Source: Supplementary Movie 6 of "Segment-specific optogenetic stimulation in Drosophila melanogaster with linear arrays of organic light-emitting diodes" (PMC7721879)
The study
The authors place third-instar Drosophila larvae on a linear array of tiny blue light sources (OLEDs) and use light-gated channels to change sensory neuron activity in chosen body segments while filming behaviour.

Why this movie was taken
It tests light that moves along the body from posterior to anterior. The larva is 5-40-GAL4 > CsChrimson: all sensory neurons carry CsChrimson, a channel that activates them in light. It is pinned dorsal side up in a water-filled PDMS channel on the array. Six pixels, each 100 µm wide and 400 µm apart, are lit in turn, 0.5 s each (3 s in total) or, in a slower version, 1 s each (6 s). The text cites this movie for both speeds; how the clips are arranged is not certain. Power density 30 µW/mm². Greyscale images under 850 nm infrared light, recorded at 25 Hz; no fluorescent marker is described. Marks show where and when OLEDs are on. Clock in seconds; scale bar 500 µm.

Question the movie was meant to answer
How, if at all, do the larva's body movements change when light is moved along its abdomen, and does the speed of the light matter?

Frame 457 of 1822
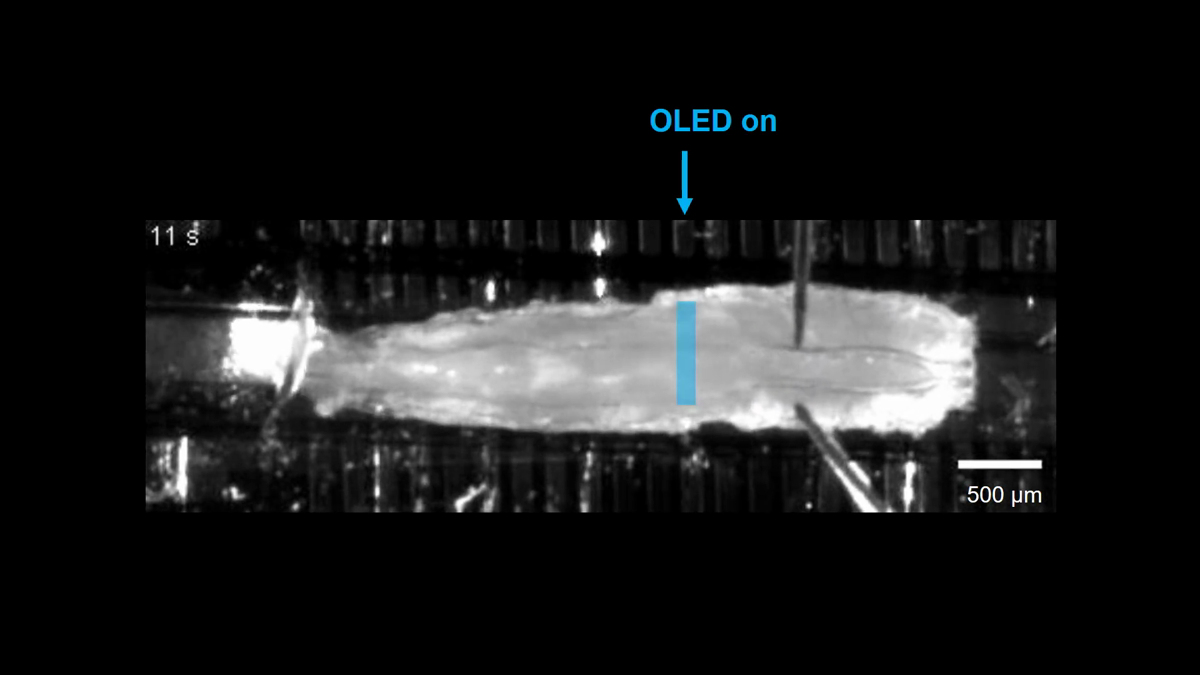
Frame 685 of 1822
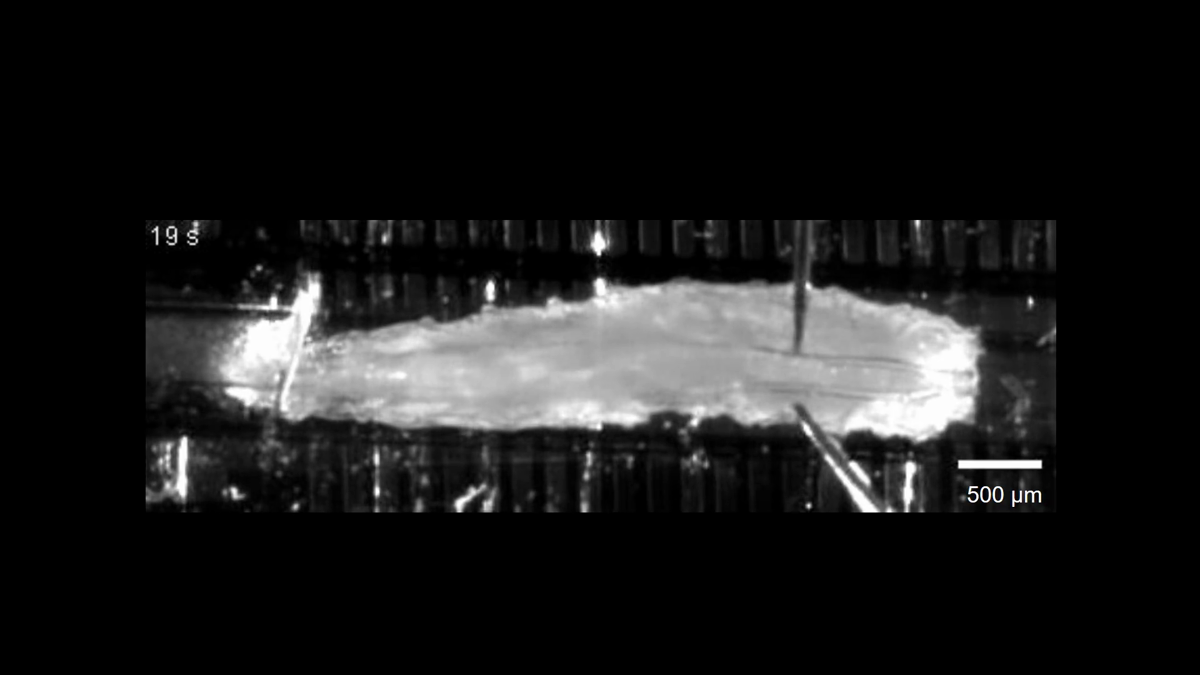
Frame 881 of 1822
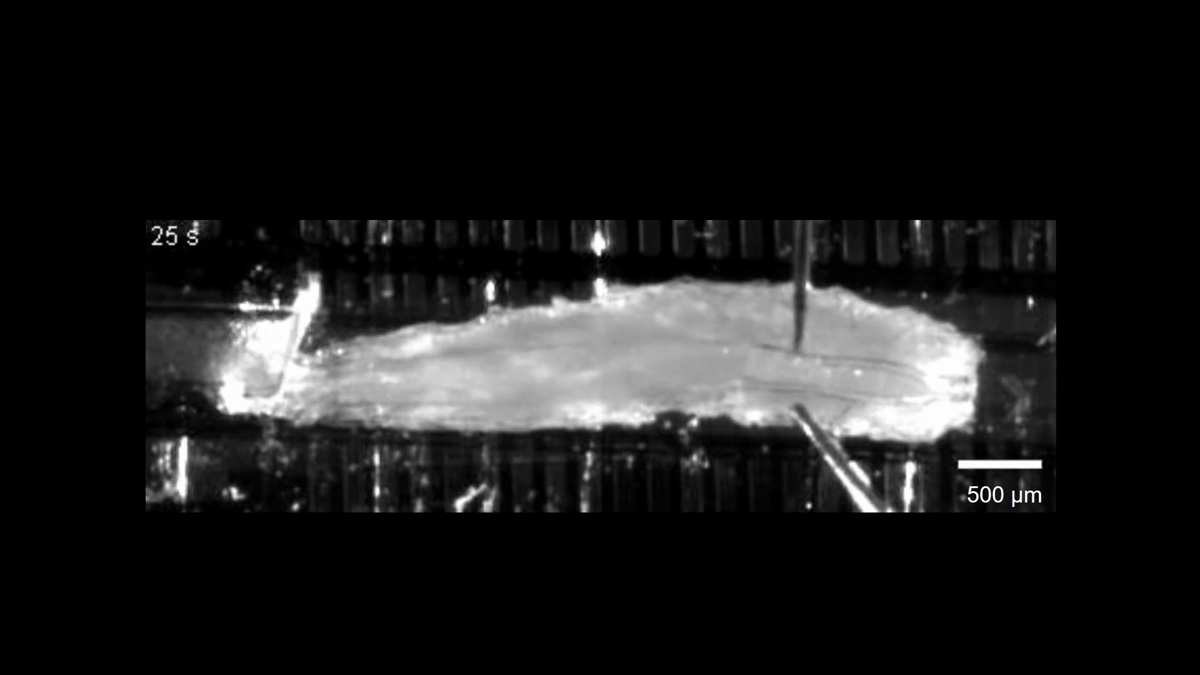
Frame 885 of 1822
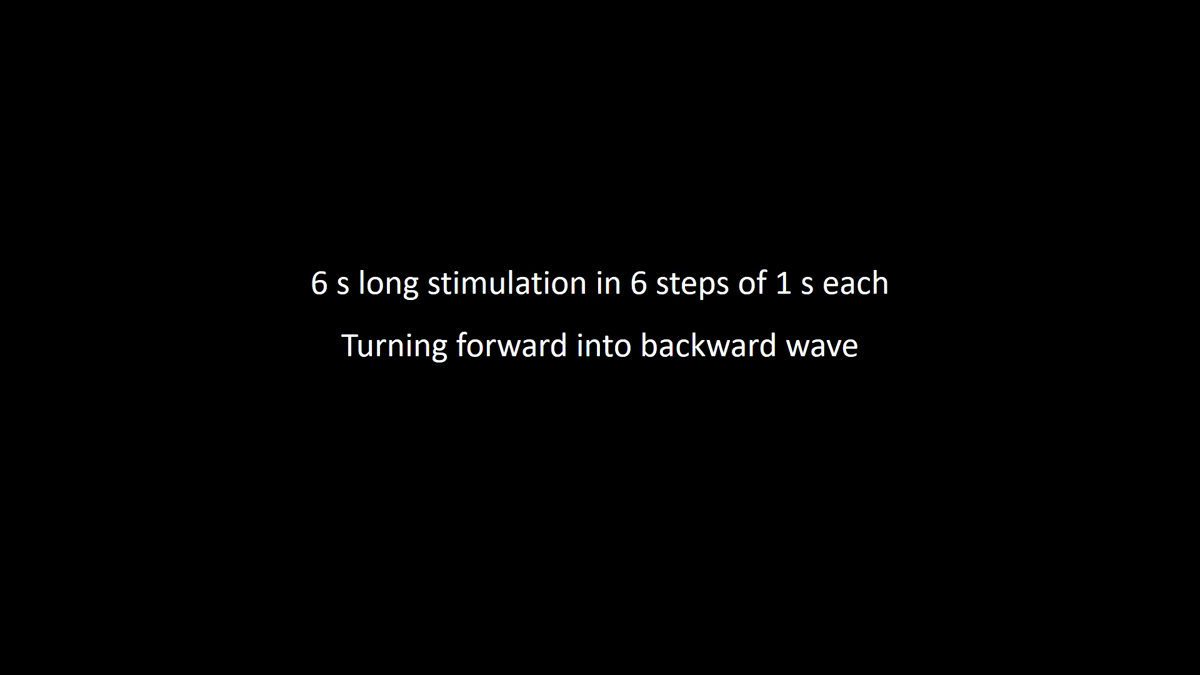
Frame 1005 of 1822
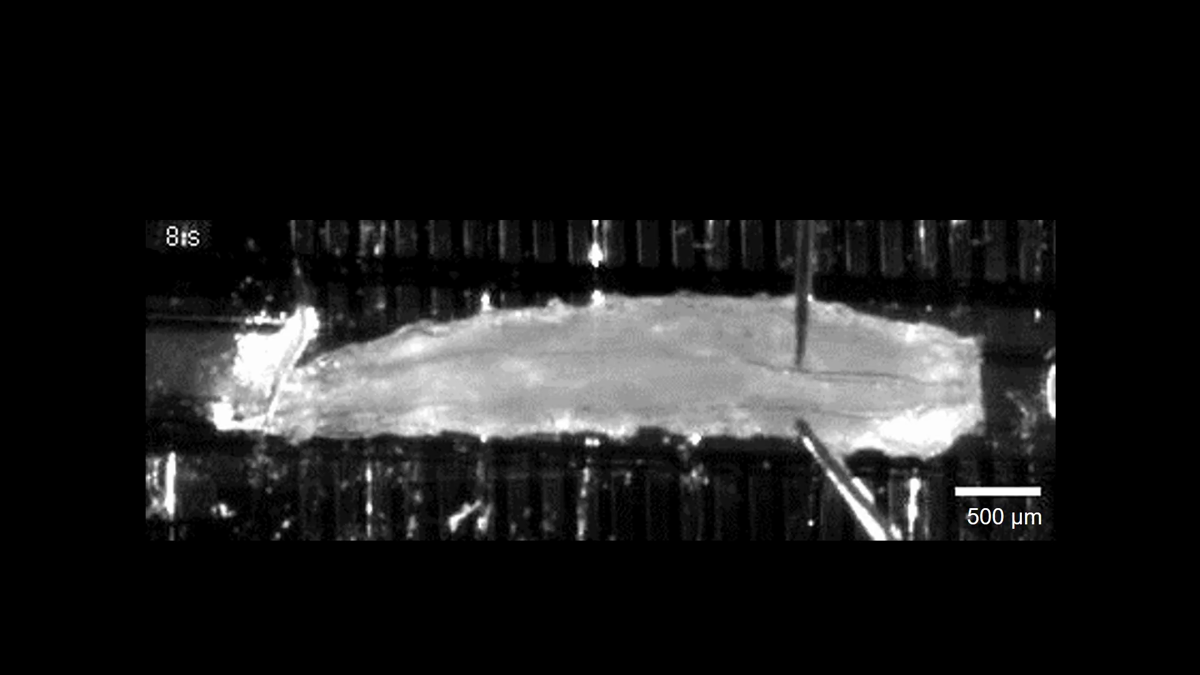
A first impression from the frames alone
The slow-trial response is already larger and earlier before the fast and slow stimuli differ. Seen and noted: in the fast trials the larva is nearly still for about 0.4–0.5 s and the tail draws in little (about 40 µm in the second). In the slow trials the tail starts to move within about 0.25 s and has drawn in by more than 200 µm about 0.5 s after onset. Established from the protocol: at equal power both protocols give the same light at the first site for the first 0.5 s. Inference: at least the early difference cannot come from the speed of the light. It points to circuit state, sensitisation by earlier trials, posture or restraint, or a difference in delivered light. The posture at frame 1005 closely resembles frame 881, so this may be the same larva soon after the fast trials. That would suit sensitisation, although the second fast response was weaker than the first. This changes the summary's suggestion that slower light gives stronger responses.

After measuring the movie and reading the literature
Larva's first twitch differs before light speeds differ
In one movie of apparently one fly larva, the tail pulled in much further in both slow-light trials than in both fast-light trials before the two light programs had diverged, so this early difference cannot be due to light speed, but four unrandomised trials cannot show what did cause it.

What cannot be tested comes first: the cause. That needs randomised fast and slow trials in several larvae; the movie has two of each, apparently in one larva, in unknown order.

A larva whose sensory neurons are switched on by light was exposed to a light spot stepping from tail to head, either quickly (0.5 s per site) or slowly (1 s per site). For the first 0.5 s the programs are the same by design: one posterior pixel, one drive current.

The difference is present in that window. At 0.40 s, the last sample before the fast program moves on, the tail tip had drawn in by 37 and 27.5 px (about 220 and 160 um) in 2 of 2 slow trials and by 0.5 and 0.1 px in 2 of 2 fast trials; pre-light noise is 0.1-0.2 px. Optic flow of the tail's texture agrees in direction but is less clean: -18.4 and -4.1 px (slow) against -0.3 and -2.3 px (fast), with no fast2-slow2 difference at 0.27 s. So "larger" holds, while "earlier" is clear only for the first slow trial. The second fast tail response was larger than the first, not weaker.

Artefacts: the OLED's own glow in the tissue appears in the same sampled frame as the label in 4 of 4 trials, so the onsets are real to 0.13 s. The glow looked stronger near the tail in slow trials, but on unsaturated, brightness-matched pixels fast1, fast2 and slow1 are alike; slow2 keeps extra light in its far tail and began with a curled tail. Pre-light movement was low in all four, slightly higher in fast1.

Meaning: ruling out light speed for this early window is sound. The proposed causes are not separated. Posture links the end of the fast clip to the start of the first slow clip, which would suit sensitisation, but slow2 was weaker than slow1 by flow and the reverse order is not excluded. Separation of two against two has a one in six chance. In the paper's nine fast stimulations the trace begins about 0.1 s after light, and at least two trials contract by about 0.27 s, so fast trials are not generally late. I favour ordinary state-dependent variation (about 75%).

The paper plots early timing (Fig. 7b, d), not amplitude, and does not compare the shared half second. History-dependent responses to identical stimuli are known in larvae (PMC10586805). Side note: the "Fast forward waves" clip is still for about 2 s before light, whereas the text ascribes that pattern to larvae already crawling; its earlier history is not shown.

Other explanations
1. Sensitisation by earlier trials (about 15%). For: tail flow rises fast1 < fast2 < slow1; last fast frame (881) and first slow frame (1005) have the highest between-clip body match (NCC 0.77-0.80). Against: slow2 is slower and weaker than slow1 by flow; the first fast frame (337) also matches the later slow clip fairly well (1465, 1821: NCC 0.63-0.71), so slow-before-fast order is not excluded; order and interval are unstated.

2. Different delivered light (about 5% for slow1; possible contributor in slow2). For: raw tail-side halo 4.4 and 6.1 v 1.9 and 2.3; in slow2 the far-posterior step stays high on matched pixels (7.7 v 3.0-3.3, x 935-965). Against: for slow1, the largest responder, the difference vanishes on matched pixels.

3. Timing error of labels (<3%): excluded to 0.13 s.

4. Speed of light: cannot act before the programs diverge. It may still affect later movement; that was not tested.

5. Native blue-light response: a control larva is labelled as reacting at 32 uW/mm2 on the large OLED (Supp. Figs 3-4). It may add to the response but is common to both protocols.

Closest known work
Nearest opened: PMC10586805 (passages): larvae given repeated identical vibration pulses change their response from pulse to pulse, mostly towards weaker ones, with desensitisation and re-sensitisation. Same: response to an identical stimulus depends on history. Differs: vibration, free crawling, mainly habituation rather than growth. What is left as new is only this instance: four local light pulses in apparently one pinned larva with unequal early tail withdrawal.

PMC7721879 (opened, source): responses depend on behavioural mode and outlast the stimulus by seconds; identical first pulses are not compared.

Not opened, abstract only: PMC3748116 (precisely timed vibration, air, heat and optogenetic stimuli); PMC11775277 (context-dependent competition of startle and escape).

PMC4971487 (opened by keyword, no match; OLEDs driving motor neurons).

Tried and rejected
Label misalignment: rejected. Unequal light as the cause in slow1: suggested by raw halo, removed by saturation-matched pixels; not removed for slow2's far tail. Pre-light movement: low in all four, but fast1 is slightly higher (mean 1.23 v 0.73-0.91, max 1.88) with small head motion just before light, so its state was not identical. Median tail edge: misleading in slow2 because of the curled tail and nearly blind to fast1's motion, so tip edge and flow were added. First clock-flip test used a wrong crop and found nothing; repeated, changes coincide with the label at 397, 701, 1069 and 1525, though that crop also changes at bar steps and so is not an independent clock test. Movies 2, 3, 5: too mixed with dose and crawling to serve as replicates. Movie 4: viewed only.

